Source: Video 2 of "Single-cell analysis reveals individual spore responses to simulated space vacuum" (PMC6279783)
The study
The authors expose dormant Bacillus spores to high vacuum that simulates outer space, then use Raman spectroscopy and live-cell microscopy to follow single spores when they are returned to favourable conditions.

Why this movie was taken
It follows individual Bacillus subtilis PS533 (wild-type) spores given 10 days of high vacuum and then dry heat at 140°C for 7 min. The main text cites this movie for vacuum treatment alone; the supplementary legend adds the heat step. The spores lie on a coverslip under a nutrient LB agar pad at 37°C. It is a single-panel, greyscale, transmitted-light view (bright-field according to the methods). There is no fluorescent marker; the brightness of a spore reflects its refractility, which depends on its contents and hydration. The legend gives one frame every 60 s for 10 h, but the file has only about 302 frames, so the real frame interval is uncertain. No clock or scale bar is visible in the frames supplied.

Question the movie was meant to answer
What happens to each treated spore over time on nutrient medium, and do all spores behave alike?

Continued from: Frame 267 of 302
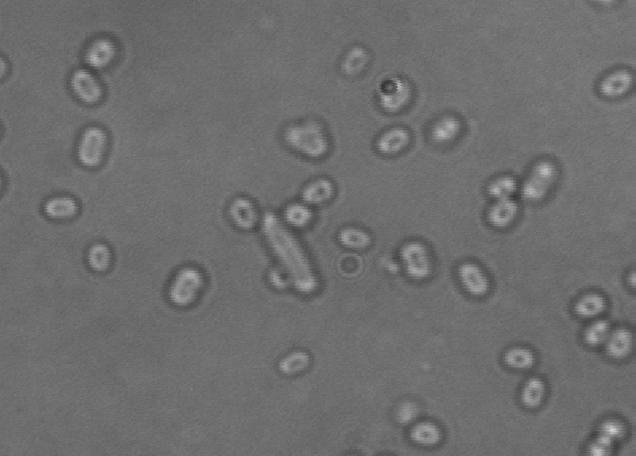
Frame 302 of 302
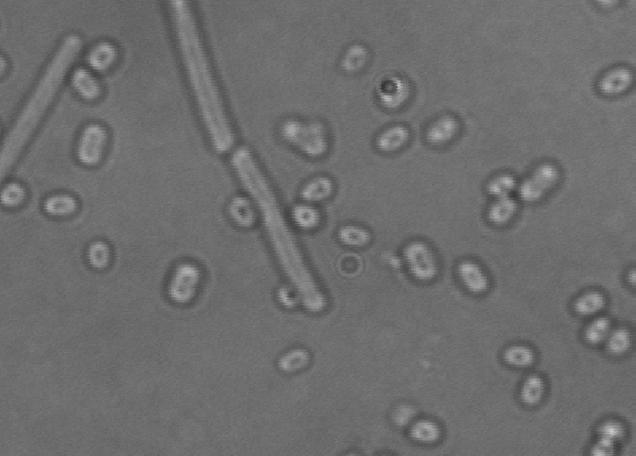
The recovered *B. subtilis* spore has become a dividing lineage. Its rod doubles in length from frame 267 to 285, shows a distinct constriction by 290, and is two offset daughters by 302, the lower alone twice the parent's length at 267. This requires chromosome segregation and, from other work, an FtsZ-guided septum followed by wall splitting. Doubling now takes about 17 frames, or 35 min if the file spans 10 h, so growth has probably quickened a little. The small rounded body still follows the lower pole, as shed coats do on untreated cells in the companion movie.

A second long rod pushes in from the left edge at frame 296, just after a spore there is shoved inward. Its tip advances faster than the whole first lineage extends, so it probably belongs to a long chain out of view, and recovery is not unique.

The triangular spore becomes more lobed without forming a rod. Untreated spores pass through a similar shape within a few frames as the cell leaves its coat, so this one may be stuck at coat opening. The lobed candidate hardly changes.

All tracked spores germinated, but most remain short, whereas all seven well-separated or paired untreated spores grow out. The treatment therefore limits recovery after germination more than germination itself. Without a damage marker, slow repair and death remain unresolved.

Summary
Dormant *B. subtilis* spores keep a dry, CaDPA-rich, refractile core. Nutrients trigger CaDPA release, cortex digestion and hydration; an outgrowing cell must then restart metabolism and build new wall. Times here assume that the file spans 10 h (about 2 min per frame). Growth rates favour this: the recovered cell doubles in 17 frames and untreated cells in the companion movie in about 45, so at 1 min per frame the treated cell would grow implausibly faster.

Seventeen of 30 trackable spores lost refractility by frame 27 (0.9 h), most others by frame 73 (2.4 h), and the last at frames 201–205 (about 6.7 h). Waiting times varied widely, while most losses, once begun, took only a few frames, so the delay lies mainly in triggering. Germinated spores then stayed short for hours.

One spore clearly recovered: it lengthened from about frame 222, swung out of its coat between 240 and 241 (8 h), constricted by 290 and was two cells by 302. Another long rod entered from the left edge at 296, its origin unseen. One spore bulged from about frame 238 without forming a rod. At least three germinated spores abruptly shrank or lost contrast (frames 211, 222 and 243) and did not recover, probably through envelope failure. Most others remained short. Loose spores were dragged in sudden shared jumps and then crept back; no motility was evident.

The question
The movie answers it largely. The spores do not behave alike. Every spore that could be followed germinated, but at very different times (frames 27, 73, 106, 135, 205), and touching neighbours often differed. Only one is seen to go from spore to dividing cell, about 135 frames (4.5 h) after germinating; a few swelled or changed shape, some of those collapsed, and most stayed short. In the companion movie, all seven well-separated or paired untreated spores germinated and grew out, those timed about 100–120 frames after germinating (roughly 2 h if that file spans 5 h). The treatment therefore limits recovery after germination more than germination itself. In other work, spores killed by dry heat also germinate but do not proceed through outgrowth, and DNA is the main target (PMC8342367). The movie cannot show whether the short ones are dead or slow, nor separate vacuum from heat: it has no damage marker and no vacuum-only or heat-only control, and the treatment description is inconsistent.

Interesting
1. The spore that recovered was among the last to germinate (frame 106). Slow triggering and later damage may be independent, or its delay may reflect an undamaged but receptor-poor spore. The sequence is fairly certain, but it is one spore. Tracking hundreds, with a germinant-receptor reporter, would test for correlation.

2. Some germinated spores collapsed within one or two frames, hours after germinating. The clearest, left of the central group, had enlarged by about a quarter since frame 180 before shrinking at 243. A wall or membrane weakened by the treatment may fail once the cell builds turgor and starts to grow, so some losses could be late lysis rather than failure to wake. The contrast drop is clear, its cause a guess; tilting or a torn coat could contribute. A membrane-impermeant DNA dye and a membrane-potential dye would test it.

3. One spore became triangular, then lobed (frames 238–302), without forming a rod. Untreated spores show a similar shape for a few frames as the coat opens, so this one may be stuck there, with a stiffened coat or too little growth to break free. Fluorescent D-amino acids would show wall synthesis, and labelled coat proteins would show whether the coat opened.

